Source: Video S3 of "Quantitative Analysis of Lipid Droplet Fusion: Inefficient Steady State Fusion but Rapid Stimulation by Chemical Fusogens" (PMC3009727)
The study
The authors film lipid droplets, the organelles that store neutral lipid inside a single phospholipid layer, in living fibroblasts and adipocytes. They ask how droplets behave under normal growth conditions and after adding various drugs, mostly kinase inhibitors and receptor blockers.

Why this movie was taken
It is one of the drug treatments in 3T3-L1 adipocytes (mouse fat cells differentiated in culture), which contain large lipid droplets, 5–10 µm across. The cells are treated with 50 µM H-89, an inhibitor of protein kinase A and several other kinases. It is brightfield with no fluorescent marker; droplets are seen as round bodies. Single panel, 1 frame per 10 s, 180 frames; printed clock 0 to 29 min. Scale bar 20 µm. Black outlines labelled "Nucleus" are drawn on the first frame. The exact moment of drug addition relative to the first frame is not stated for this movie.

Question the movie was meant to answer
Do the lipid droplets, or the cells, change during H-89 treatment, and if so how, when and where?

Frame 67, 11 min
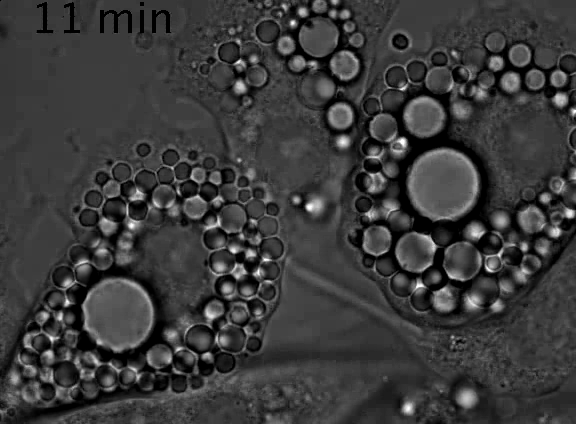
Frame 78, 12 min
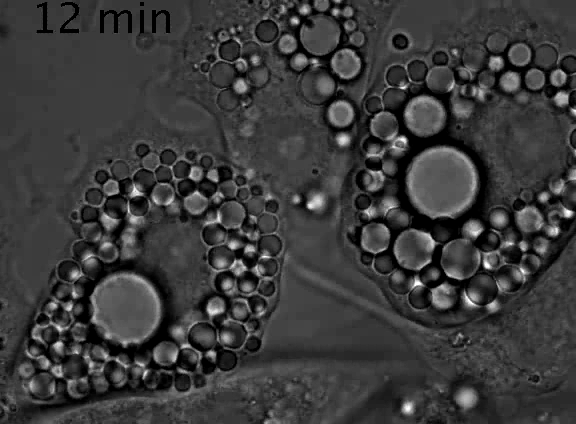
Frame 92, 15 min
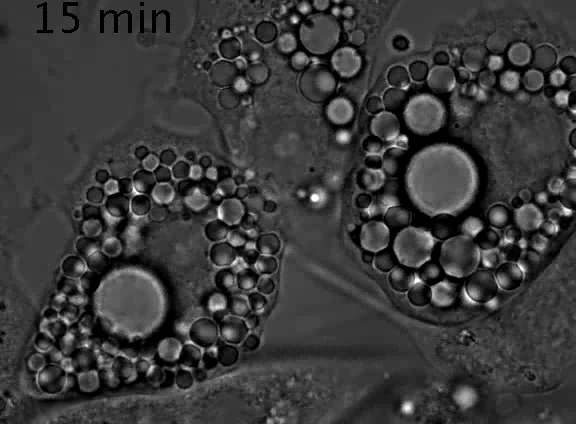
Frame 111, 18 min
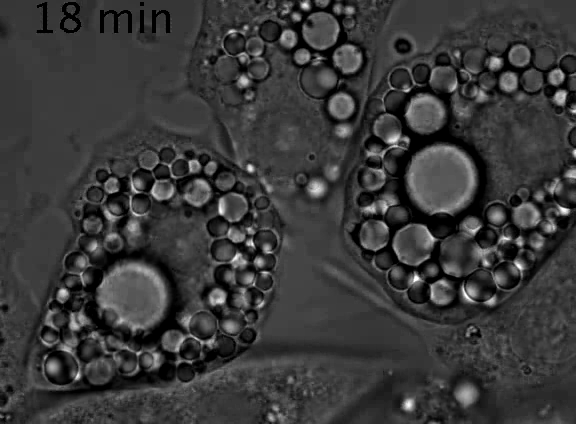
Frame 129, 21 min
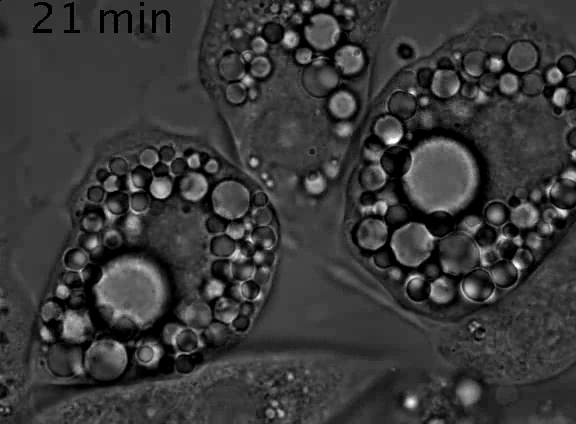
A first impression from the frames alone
Retraction and fusion separate: the upper cell becomes compact but hardly fuses, while the nearly stationary right cell fuses. Seen: the upper cell changes from a barely visible thin outline to a compact, sharply bounded body by about frame 139, yet its larger droplets, several of them touching, stay separate to frame 180. The right cell's droplet store moves little but undergoes several mergers. Inference: shape change and droplet fusion may be two parallel drug effects, not cause and effect. Droplet density, size or coat composition may set which cell fuses.

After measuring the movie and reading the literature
Rounded fat cell keeps its droplets unfused
In one H-89 movie all three fat cells draw in their edges, but one keeps nearly all its droplets separate up to 29 minutes while the other two fuse; a late or slow start with few droplet contacts may explain it, and the paper had already concluded that rounding does not directly cause fusion.

The first reader noticed that the upper adipocyte becomes compact after H-89 yet keeps its droplets separate, while the right adipocyte, said to be nearly stationary, fuses. The first half holds, for one cell. Its left margin moves in by about 33 px or more and its rim is sharp by about frames 129-139. Its larger droplets all remain to the last frame; one that dims around frame 128 returns unchanged. One tiny droplet vanishes at frames 139-140, probably a small fusion.

The second half needs correcting. The right cell does fuse, with at least eight mergers accepted by eye, but its outline also moves in by roughly 13-17 px and sharpens. All three cells retract; two of three fuse clearly.

Does packing explain the quiet cell? Against the right cell alone it could: 12 contacts against 59, about two events expected, one seen. Adding the left cell breaks this. It goes from about 96 droplets to 38, giving about 0.64 events per contact, against 0.14-0.24 in the right cell and 0.08 in the upper. Contact number alone therefore does not account for the field. The counts are by hand, from one focal plane, and chained fusions are not independent, but the left-right gap is large.

Cells evidently differ in timing or rate. The paper says fusion under H-89 runs from about 17 to 42 min and happened in all cells observed; this movie stops at 29 min and its drug-addition time is not stated. Another adipocyte in Figure 4b is fusing by 5 min, and Figure S1b plots a wide error on events per fibroblast. A late or slow upper cell is my preferred account, at about even odds; a less fusogenic droplet surface remains possible and untested.

Other movies do not repeat the pattern. In S4 all three large cells fuse, including one still broadly spread, but its margin also draws in around then, so it shows only that full rounding is unnecessary.

That shape change and fusion are parallel drug effects is the source paper's own conclusion: nocodazole, cytochalasin D and trypsin did not cause fusion, and Figure S2 is titled 'Cell rounding does not trigger LD fusion'. Figure 3a prints this very field without discussing the upper cell. The movie cannot itself establish independence, because neither process was blocked in it. What is left as new is one uncommented quiet cell and unequal fusion per contact among three cells. I score it low.

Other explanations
1. The upper cell's droplets have an intrinsically less fusogenic surface (coat or phospholipid). About 0.28. For: a few droplets look touching for over 10 min without merging; the per-contact shortfall against the left cell. Against: no coat marker in this movie; the shortfall against the right cell is within chance at a 2 px gap; the paper says all H-89 adipocytes observed fused.
2. Retraction causes fusion, but only in droplet-crowded cells, by squeezing. About 0.14. For: both fusing S3 cells retract; the spread S4 cell's margin moves in about 25-30 px at about frames 25-60, around when its clusters fuse. Against: nocodazole, cytochalasin D and trypsin gave no fusion in the paper; the S4 cell is still broadly spread when it fuses.
3. One focal plane misleads: apparent contacts overlap in z, or fusions happen above the frame. About 0.08. For: one upper droplet overlaps another object from about frame 60, and the cell is cropped. Against: in-view large droplets all remain identifiable. Not testable without a z-stack.

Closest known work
Nearest, opened: PMC3009727 (source, by keyword passages and figures). Same: rounding and fusion are separable, shown by perturbation. Left over: one adipocyte in S3 that retracts with almost no fusion by 29 min, not commented on, plus unequal fusion per contact among three cells.
PMC5380971 (opened by keyword passages): in U2OS cells, myosin IIa loss or inhibition, or actin disruption, prolongs droplet association and enlarges droplets. Same: contact duration and actomyosin bear on coalescence. Differs: cell type, no H-89 comparison of whole-cell rounding.
PMC5407891 (opened by keyword passages): live 3T3-L1 droplet fusion without drug; no comparison with cell shape.
PMC3237475 (FSP27, abstract only): clustering precedes fusion. PMC4755750 (CIDEA, abstract only): docking and phosphatidic acid binding. Neither treats drug or rounding in the abstract.

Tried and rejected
Contact number as a sufficient explanation: supported by the right cell, then rejected when the left cell was added.
Automatic merger counting by frame differences: also responds to focus and rearrangement, so events were checked by eye.
Threshold edge detection: unreliable on most lines, jumping to fibres or background; only the upper-cell y=60 line was used, right-cell edges were read from enhanced frames.
The spread S4 cell as fusion with no retraction: its margin also moves in.
Scale conversion: the bar overlaps cell edges, so distances stay in pixels.
Vehicle comparison: no movie supplied.

